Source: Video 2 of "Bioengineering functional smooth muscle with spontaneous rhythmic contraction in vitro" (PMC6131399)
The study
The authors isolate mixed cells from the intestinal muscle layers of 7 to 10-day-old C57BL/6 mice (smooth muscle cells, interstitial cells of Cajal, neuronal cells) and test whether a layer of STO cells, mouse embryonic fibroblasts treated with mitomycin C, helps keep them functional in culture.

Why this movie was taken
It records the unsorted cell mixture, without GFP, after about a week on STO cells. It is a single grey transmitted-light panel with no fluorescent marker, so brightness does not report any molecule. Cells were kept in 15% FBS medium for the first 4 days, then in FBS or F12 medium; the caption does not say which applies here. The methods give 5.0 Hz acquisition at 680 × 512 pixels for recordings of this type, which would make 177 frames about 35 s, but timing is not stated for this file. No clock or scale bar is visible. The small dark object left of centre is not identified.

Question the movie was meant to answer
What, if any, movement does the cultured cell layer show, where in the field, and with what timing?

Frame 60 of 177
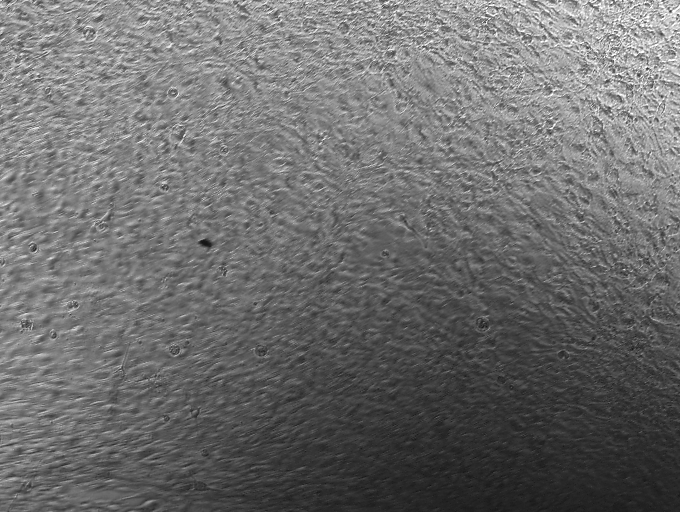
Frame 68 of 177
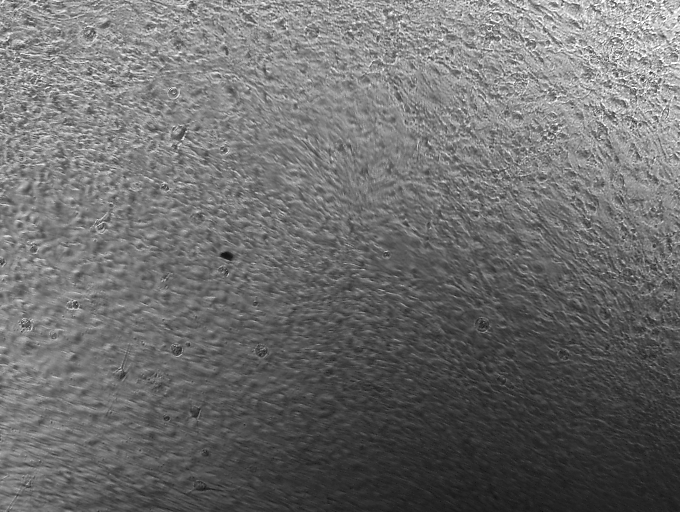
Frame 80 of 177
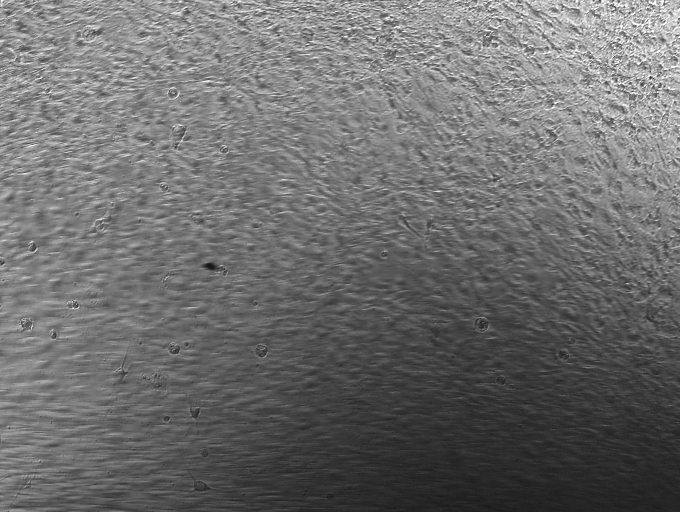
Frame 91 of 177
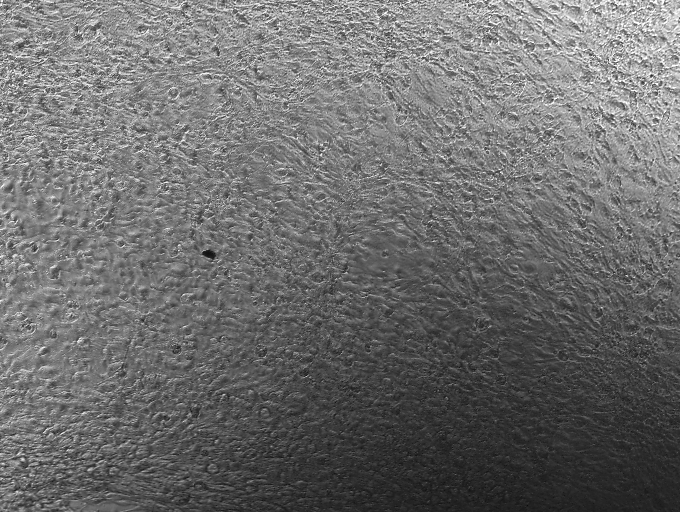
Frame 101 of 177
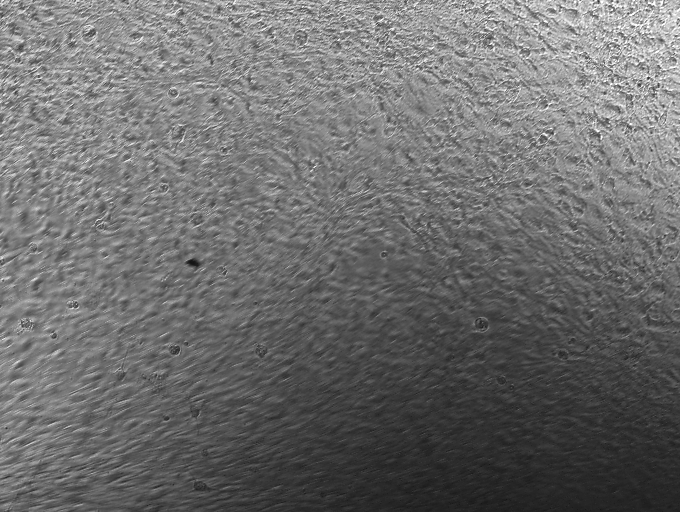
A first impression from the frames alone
The path traced by the sheet changes its sense of rotation from beat to beat, alternating over beats 3 to 6. Seen: read across the sampled frames, the object's path is a loop or open arc, not a straight out-and-back line. In beat 3 (frames 57-76) it goes left, then right along a lower path (anticlockwise). In beat 4 (78-96) it goes left along the lower path and returns along a higher one (clockwise). In beat 5 (99-119) it goes left, down, right along the bottom, then up (anticlockwise). In beat 6 (121-141) it goes left, up, then right along the top (clockwise). Beat 7 is a narrow path, roughly clockwise, and beat 8 is down, right, up (anticlockwise). Established: one force acting through elastic attachments should give much the same path each time, and a loop needs two force directions out of phase. Inference: the phase order of two muscle groups may flip between beats, a mechanical alternans produced by a fairly steady timer. Four to six beats are too few to exclude chance.

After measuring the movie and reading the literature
Beating sheet's curved paths vary; no proven alternation
A sheet of cultured gut muscle slides along a different curved path at each beat, but the apparent clockwise/anticlockwise alternation covers only four of eight beats, is no more than chance would give, and is not caused by the contraction patches visible in the frame.

The test that mattered most went against my first reading. I had thought that contraction patches visible in the sheet steered its path. Subtracting the motion such patches would impose leaves the loop sense unchanged in 6 of 6 beats (3 to 8) and removes only 2-27% of raw area in beats 3 to 6. The force that bends the path comes mostly from outside the frame, and its cause is untested.

What is seen is sound. Cells on the dish bottom stay still while the sheet above them slides tens of pixels per beat. The dark object is a fair marker: flow of the surrounding tissue reproduces its path to about a pixel. Cut at each onset, the object encloses -421, +416, -797 and +343 px^2 in beats 3 to 6, anticlockwise negative, and at least 94% of 54 landmarks agree in each, with or without drift removal.

That is 4 of 8 beats, and the pattern is fragile. Beat 3 is an open hairpin that hardly turns. Moving the cycle boundaries breaks the alternation; high-passing with onset boundaries keeps it. Beats 1-2 and 6-7 do not alternate. A run of four in eight coin tosses has probability 0.37. Most of the motion is shared translation, so many landmarks are one piece of evidence. Alternation appears in 0 of 2 other testable movies.

A swap of two muscle groups is not seen. In 6 of 6 later beats the field is first stretched, with a leftward first stroke in 5 of 6. A local contraction follows in 5 of 6: the same patch in beats 3, 4 and 6, a lower band in beat 5, a top patch in beat 7. Tissue flanking the repeated patch shrinks to 0.84-0.89 of median area in its three local events. The object moves towards the patch in 5 of 5 events, but usually much farther than the patch predicts. The same patch accompanies loops of both senses. Two unseen groups outside the frame could still swap; this movie cannot tell.

The paper reports only frequency for this culture, and its supplement text has no motion paths. The nearest work, from the same laboratory, shows coordinated contracting clusters and displacement vectors; shifting contraction patches are known in uterus. What remains new is a description of one sheet: variable, non-retraced beat paths with occasional late local contractions. A weak lead, that one patch keeps its own 26-frame rhythm, breaks after four cycles. The finding is of low interest, and alternans is not supported.

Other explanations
1. Local patches in view steer the loops (my earlier reading). Sign unchanged after removal in 6 of 6 beats; some contribution in beat 5. Main cause 0.08.
2. Slow vertical drift alone. For: net vertical shift +27, -9, +13, -18 px matches the signs of beats 3-6; most of beat 3. Against: after linear detrending beats 4-6 still enclose +163, -667, +164. Sole cause 0.1; contributor 0.7.
3. Mechanical alternans, two muscle groups swapping order. Against: stretch comes first in 6 of 6 later beats and local contraction later in 5 of 6; no swap seen; beats 6-7 repeat; 0 of 2 other movies. Two unseen off-field groups swapping cannot be excluded. 0.04.
4. Visco-elastic hysteresis with one puller. Would hold one sign, as late Video 4 does. 0.03.
5. Stage, tracking or codec artefact. Fixed dish cells and agreement of two trackers. Below 0.02.

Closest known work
Nearest: PMC5931477 (opened, passages read): same laboratory and cell type; coordinated contracting clusters, frequency per cluster, displacement vectors, partial detachment. Left as new: beat-by-beat path and strain of one sliding sheet, a description from one movie.
PMC6131399 (opened): source; same rhythm, no path analysis.
PMC6882407 (opened, passages): rabbit uterus area-strain maps with contraction patches at shifting sites. Differs: whole organ, slower.
PMC7511828 (opened, passages): cardiomyocyte sheets whose motion order does not simply follow electrical order. Differs: cardiac; no loop alternation in passages read.
PMC12373395 (opened, passages): gut organoids with different rhythms synchronise through smooth muscle.
PMC4740389 (abstract opening only): weakly coupled intestinal pacemaker model.

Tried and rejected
Patch-steering hypothesis: rejected by subtraction, 6 of 6 signs unchanged. Stage motion. Tracker error. Fixed-range template tracking of Videos 3 and 4 saturated, replaced by predictive tracking; a first attempt failed on a library option. Alternation tested by boundary jitter, detrending, high-pass, shifted segmentation and run chance. A search for smooth-muscle mechanical alternans returned only cardiac papers. Not runnable here: recordings of minutes, paired calcium, a wider field showing the off-field puller.

